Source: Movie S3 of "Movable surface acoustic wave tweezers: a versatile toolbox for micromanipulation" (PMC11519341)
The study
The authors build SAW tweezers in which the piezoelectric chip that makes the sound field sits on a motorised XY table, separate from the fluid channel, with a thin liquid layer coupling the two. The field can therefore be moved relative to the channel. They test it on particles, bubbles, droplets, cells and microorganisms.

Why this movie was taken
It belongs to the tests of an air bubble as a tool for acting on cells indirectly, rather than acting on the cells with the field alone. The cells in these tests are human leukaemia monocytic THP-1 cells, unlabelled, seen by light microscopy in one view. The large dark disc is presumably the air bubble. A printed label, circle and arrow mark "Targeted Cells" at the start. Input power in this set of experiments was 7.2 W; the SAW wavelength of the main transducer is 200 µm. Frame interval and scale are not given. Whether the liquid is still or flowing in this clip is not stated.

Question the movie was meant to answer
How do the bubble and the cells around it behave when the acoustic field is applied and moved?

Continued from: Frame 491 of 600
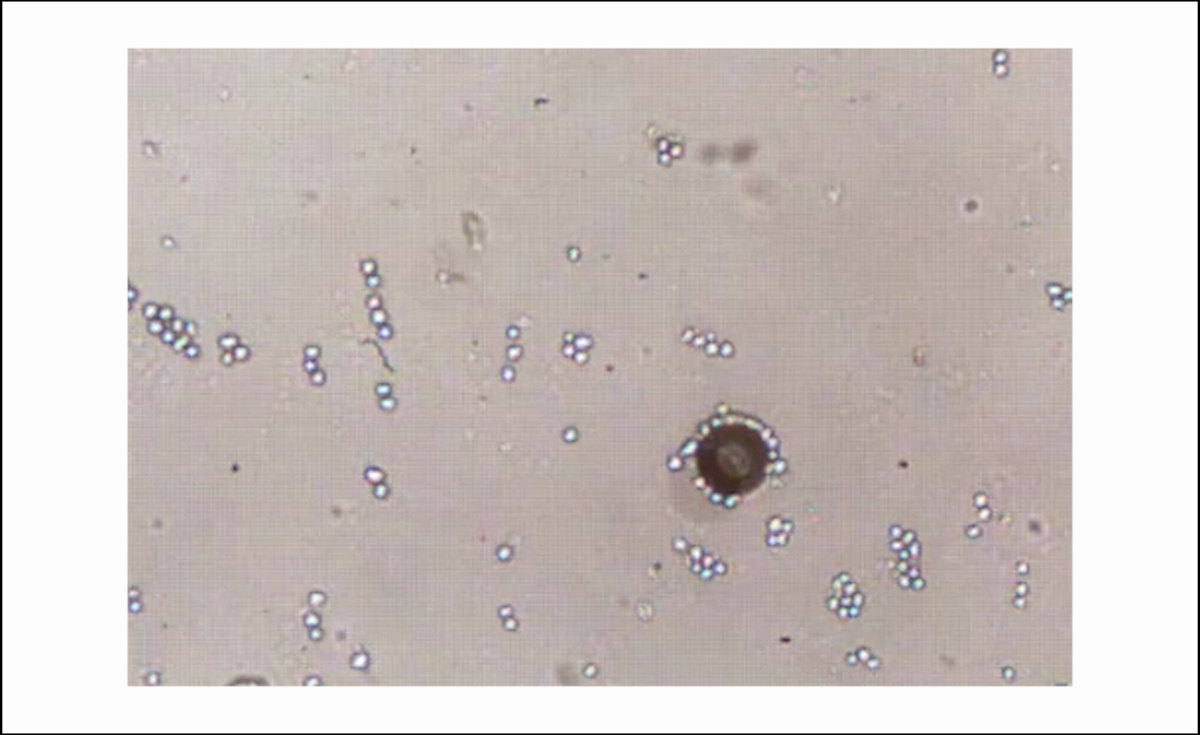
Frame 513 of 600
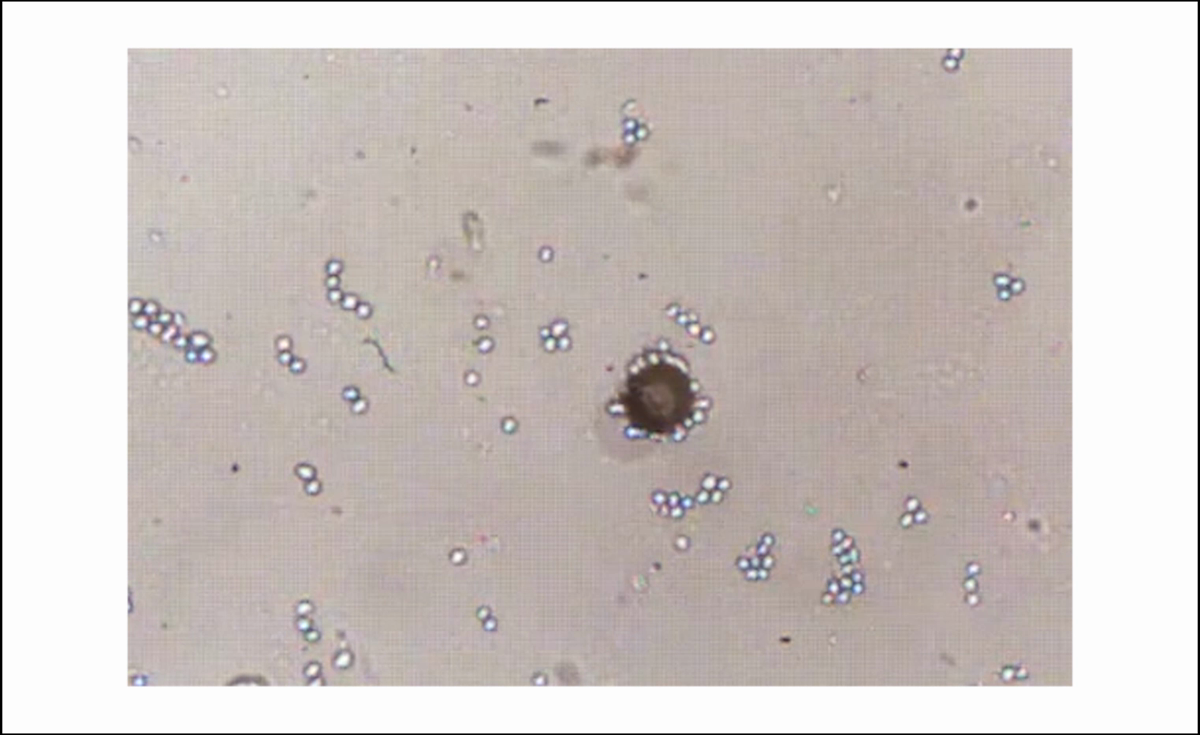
The bubble follows the field only partly: blurred marks probably on the chip shift about eight cell diameters sideways, while the bubble goes about five that way and four crosswise, mostly late. Simple lag cannot explain this crosswise move; the bubble may slide along a slanted acoustic trap or be carried by streaming.

The captured THP-1 cells spread into a nearly even ring early on, then crowd toward the upper rim again as the leading flank partly clears. Weak attraction holding cells that flow can reposition still fits.

Below and behind the bubble, groups converge on its track, as liquid closing in or streaming could cause. A chain and a four-cell cluster advance four to five diameters and meet, apparently leaving one cell out, while a trio joins another chain. The chain above moves about two diameters without contact.

Far from the bubble, two clusters merge and a five-cell chain bends without contact, so wider streaming or direct acoustic force probably contributes.

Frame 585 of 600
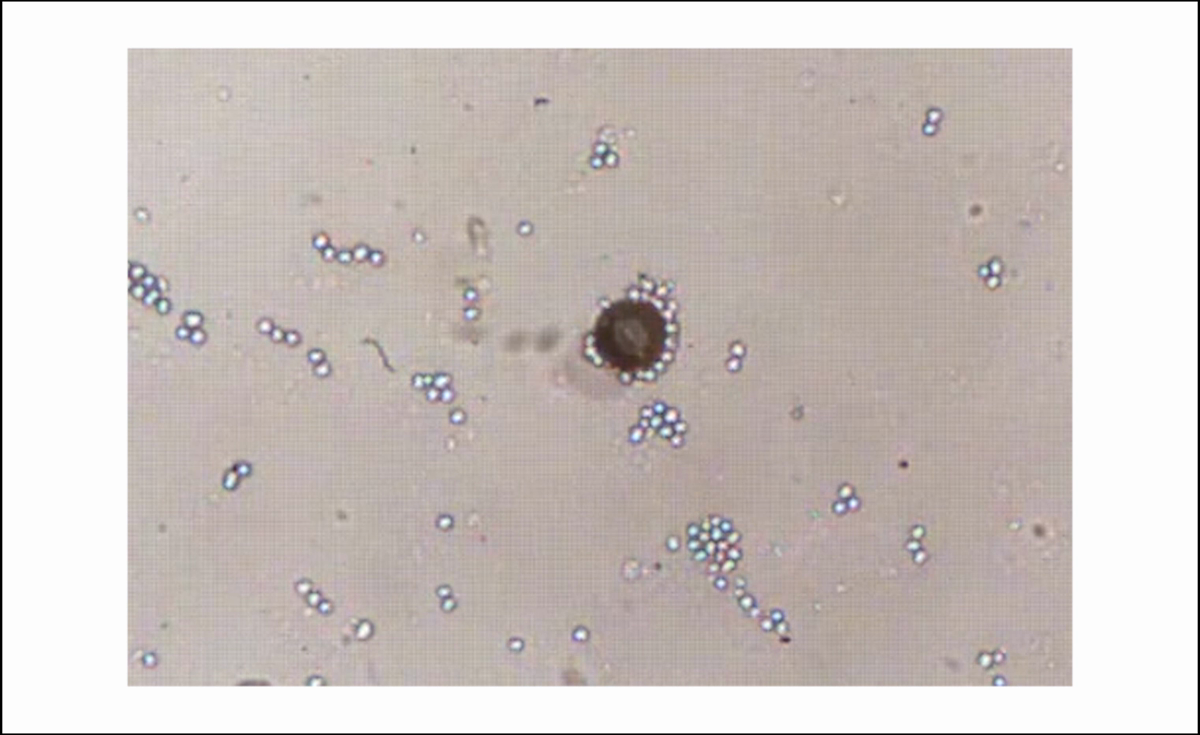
The bubble and the chip marks now move in opposite directions for a time, so my earlier picture of a lagging bubble is incomplete. The bubble advances in short steps, up and then sideways, covering under half of the marks' sideways shift of about six cell diameters. Then, while the marks descend about thirteen cell diameters, it slips down slightly, climbs nearly three and stops. It therefore slips about fifteen diameters relative to the chip, close to twice the spacing of the transducer's fingers. It may have passed into another acoustic trap of a repeating pattern or been carried by streaming, if those marks do follow the chip.

The chain above the bubble splits without contact. About three THP-1 cells stay above until the climbing bubble collects them, while a pair descends past its flank. Captured cells spread into a fuller ring, then gather more densely on the upper rim.

Below, the nearest group follows for about five diameters and rounds into a cluster. Farther off, two groups merge into a compact mass trailing a chain, with no bubble nearby. This strengthens the case for streaming or direct acoustic force on free cells.

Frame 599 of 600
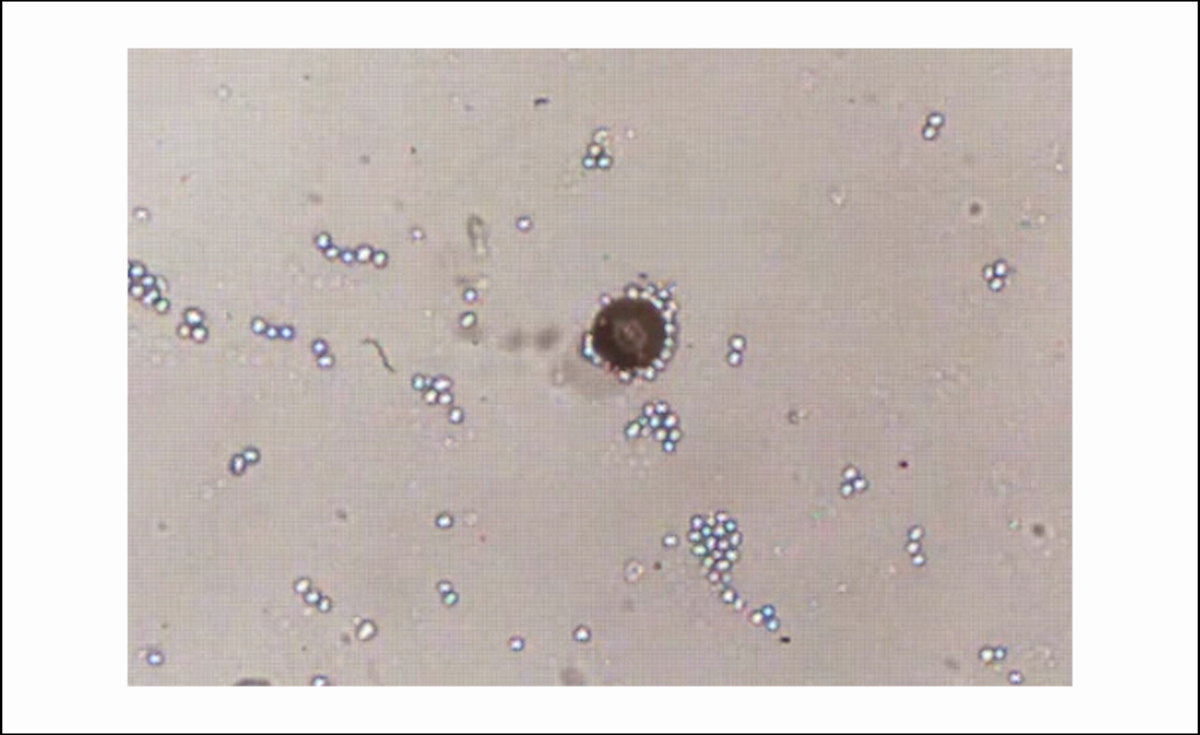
With the chip marks and bubble both almost stationary, the THP-1 cells are settling. A trio and a pair, well away from the bubble on opposite sides, each move little more than a cell diameter, mostly in the first half, then nearly stop. The chain trailing the compact mass draws toward it by under a diameter on the same schedule, and its nearest cells pack against the mass.

Viscosity would end a passive wake almost at once, so this slowing drift more probably means cells are reaching stable positions in the held field; reduced power is another possibility. Earlier I favoured streaming or direct acoustic force about equally. Settling leans slightly toward acoustic force, although quiet zones in a streaming flow could also hold cells.

The cells on the bubble's upper rim tighten slightly, and none is seen to leave. The group just below remains separate despite its closeness, so capture is short-ranged here.

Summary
THP-1 cells are rounded, unattached leukaemia cells that sound should move only weakly (typical cells have an acoustic contrast factor near 0.1 [PMC9946353]), whereas a gas bubble should respond strongly. Here the presumed bubble is the carrier, and nearby cells are shifted, caught or shed. It starts with a few cells at its rim (frame 27), advances with the chip's dark transducer band from frame 35, and shifts the largest targeted group before touching it (frames 37–47). Contact by frame 57 splits that group, and the small targeted group is taken up by frame 167. Captured cells trail as a tail (205), break away during a reversal (241), and are partly recovered on doubling back (385). They spread into a nearly complete ring by frame 445, then crowd and spread again before settling by frame 599. Weak short-range attraction, probably scattered sound or streaming, seems to compete with flow and cell-cell cohesion. Distant cells also regroup, so the field or wider streaming probably acts on them too.

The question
The movie answers this partly. It shows that the bubble can be steered through turns and reversals. It matches the transducer band closely at first (frames 35–57), but later the coupling is imperfect: it moves sideways while the chip marks descend (by 445), lags at 491, and later moves opposite to the marks (513–585), slipping about two finger spacings, perhaps between traps. Nearby cells move ahead of it without visible contact (37–47, 95), and some are captured, carried and redistributed (93, 167, 445), but many slip past or are shed (205–313). The title card calls the bubble a tool to collect cells; it does collect them, but capture is neither selective nor secure. Cells far from the bubble regroup even while it is held (405–489). Part of the shared drift at starts and reversals is only the whole channel shifting by up to about 0.6 cell diameter (27–33, 205–241, 313–385, 489–491); it cannot explain cells changing their spacing. The bubble's width also grows by about 4% between frames 95 and 420, perhaps by warming or gas uptake, although a focus change is possible. Without field-only and bubble-only controls, timing or flow tracers, the movie cannot separate scattered sound, streaming, direct acoustic force and displaced liquid.

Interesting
First, THP-1 groups behave as loose, rearrangeable assemblies: they bend, split, chain and merge, ending with a compact mass of about seventeen cells with a trailing chain (47, 205, 599). I am confident of the rearrangement but unsure whether adhesion contributes. Blocking integrins or chelating divalent cations, and comparing with cell-sized beads, would test this.

Second, several chains turned toward a similar axis while the bubble was held (489), but others lay crosswise. The field may orient cell chains; confidence is low to moderate. Rotating the field, mapping flow with tracers and repeating without a bubble would separate pressure pattern from shear.

Third, captured cells slide between caps, tail and ring while staying round and refractile (205, 445, 599). This suggests a reversible hold without gross damage, with fairly high confidence for shape but none for viability or membrane integrity. Propidium iodide uptake during exposure, calcium imaging and later viability assays, with sham and field-only controls, would reveal sonoporation or stress.

